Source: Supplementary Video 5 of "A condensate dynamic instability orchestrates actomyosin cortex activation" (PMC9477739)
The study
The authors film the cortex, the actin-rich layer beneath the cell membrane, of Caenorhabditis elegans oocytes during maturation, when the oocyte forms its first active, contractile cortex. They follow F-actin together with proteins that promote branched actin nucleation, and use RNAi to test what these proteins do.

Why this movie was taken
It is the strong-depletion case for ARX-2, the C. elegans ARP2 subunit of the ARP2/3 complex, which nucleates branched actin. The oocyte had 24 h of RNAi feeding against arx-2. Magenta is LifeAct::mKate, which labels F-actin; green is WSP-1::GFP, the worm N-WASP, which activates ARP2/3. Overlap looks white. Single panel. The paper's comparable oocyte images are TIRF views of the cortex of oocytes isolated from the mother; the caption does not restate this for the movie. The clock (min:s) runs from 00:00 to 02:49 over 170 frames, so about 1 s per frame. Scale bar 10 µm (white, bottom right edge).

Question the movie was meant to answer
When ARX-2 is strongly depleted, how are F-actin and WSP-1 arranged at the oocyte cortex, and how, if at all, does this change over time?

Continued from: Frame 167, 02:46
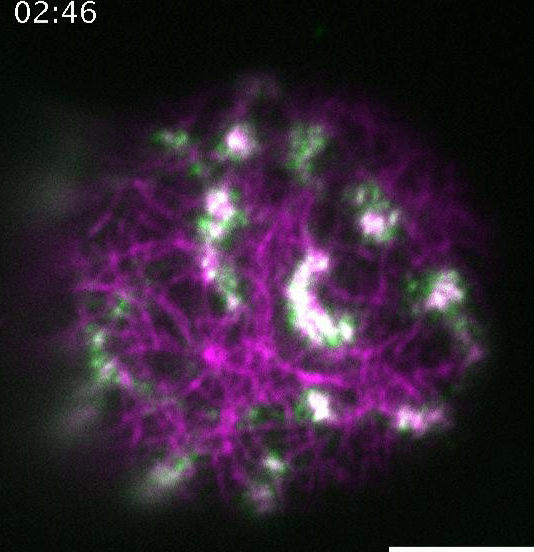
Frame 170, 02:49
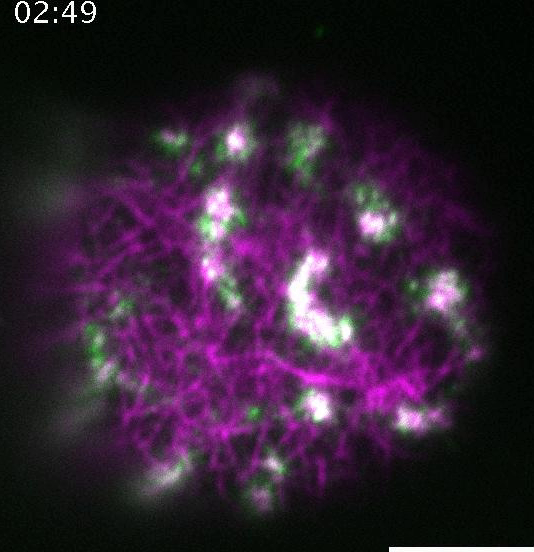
The unbranched actin ends the movie by shifting its gathering place. The compact node below the long band thins out by 02:49 and a fine mesh refills the gaps around it, while F-actin concentrates between the small patch beneath the centre and the lower-right patch, joined by the bundle still lying under the hook. Myosin focusing or local assembly could explain this, and once more the dense actin gains no visible WSP-1 and moves no patch.

Left of the small patch beneath the centre, WSP-1 goes on strengthening and by 02:47 forms a compact, actin-poor spot that lasts to the end. It condenses at the place the earlier spot occupied, so something there, perhaps leftover WSP-1 or a favourable patch of membrane, probably seeds it.

The large patches have kept their positions for nearly three minutes, with WSP-1 persisting as their actin comes and goes, although they have drawn in to about two-thirds of their starting area. Over this whole time, actin refilling a patch has rarely been followed by local loss of WSP-1. This supports normal branching being needed to end WSP-1 accumulation, although this movie has no control oocyte and cannot show the source of the patches' actin.

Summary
WSP-1 normally activates ARP2/3 at the membrane, branched actin builds on itself, and WSP-1 then leaves; in reconstitution, actin growing from N-WASP condensates limits and can dissolve them (PMC11648614). With ARX-2 depleted, WSP-1 in this oocyte instead occupies patches several micrometres across, including a band about 10 µm long (00:00). The large patches hold their places to 02:49 but draw in to about two-thirds of their starting area, mostly early, without their brightest parts dimming; the granular central patch becomes a continuous hook, while the band narrows and fragments. F-actin comes and goes on this persistent WSP-1. The hook's arm fills by about 00:20, 01:01 and 01:31, with low points near 00:44 and 01:23; its corner fills by 01:43, thins by 01:51 and is full again by 02:10 after a brief partial return. WSP-1 changes much less than actin and seldom falls as actin builds. Residual branching probably drives this, though filament capture is possible.

Between patches, a WSP-1-poor mesh, probably formin-built, rearranges within seconds. It gathers into nodes and disperses (01:15–01:22, 02:23–02:36, 02:41–02:49) without measurable inward movement of filaments and without dragging the patches, so local assembly and loss are likelier than myosin pulling.

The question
After strong ARX-2 depletion, WSP-1 lies in large, irregular, long-lived patches that partly overlap F-actin, set within a dynamic mesh of WSP-1-poor filaments and bundles. Positions barely change, whereas actin content changes strongly and patch outlines slowly; some small WSP-1 sites strengthen and weaken. The movie answers the descriptive question clearly: 00:00, 01:01, 01:34, 02:20 and 02:49 show the same large patches with differing actin. The study's other movies give the comparison it lacks. In an oocyte with normal ARX-2, WSP-1 forms small scattered foci lasting a median of about 12 s, and its pattern is largely replaced within 20 s; after moderate depletion (19 h) foci are still separate but the pattern changes more slowly; here it is still mostly the same after 2 min. This supports branched actin being needed to end WSP-1 accumulation. The mechanism is only partly answered: each condition is one oocyte, residual ARX-2 is unmeasured, and neither patch formation nor the final loss of a large patch is seen.

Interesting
1. Actin returns repeatedly to the hook's arm and corner, out of step and at irregular intervals of roughly 10–50 s, and WSP-1 holds steady or rises as it does. Assembly on WSP-1 may thus survive while the feedback that removes WSP-1 is lost. Confidence is moderate for the pattern and low for the cause; measure both signals in many patches, with labelled ARP2/3 and acute CK-666 inhibition.

2. The mesh gathers into nodes that draw in no visible WSP-1, show no net inflow, and leave patches in place. In another oocyte of the study, myosin NMY-2 clusters lie in star-like actin gatherings, so myosin could still be present here while contractility is weak. I am confident of the pattern but not the cause; image NMY-2 and CYK-1, inhibit each, and cut the mesh by laser to test its tension.

3. WSP-1 can strengthen at actin-poor sites: beyond the arm's tip (brightest at 02:15–02:19, then faint) and left of the small patch beneath the hook (weak by 02:40, compact by 02:47). Recruitment may not need dense actin. N-WASP can condense on membranes below its bulk threshold, and CDC-42 is reported to be dispensable for the oocyte's condensates (PMC11648614), so self-association on the membrane is a candidate. Confidence is moderate, since membrane contact could contribute; add a membrane marker and vary WSP-1 dose.

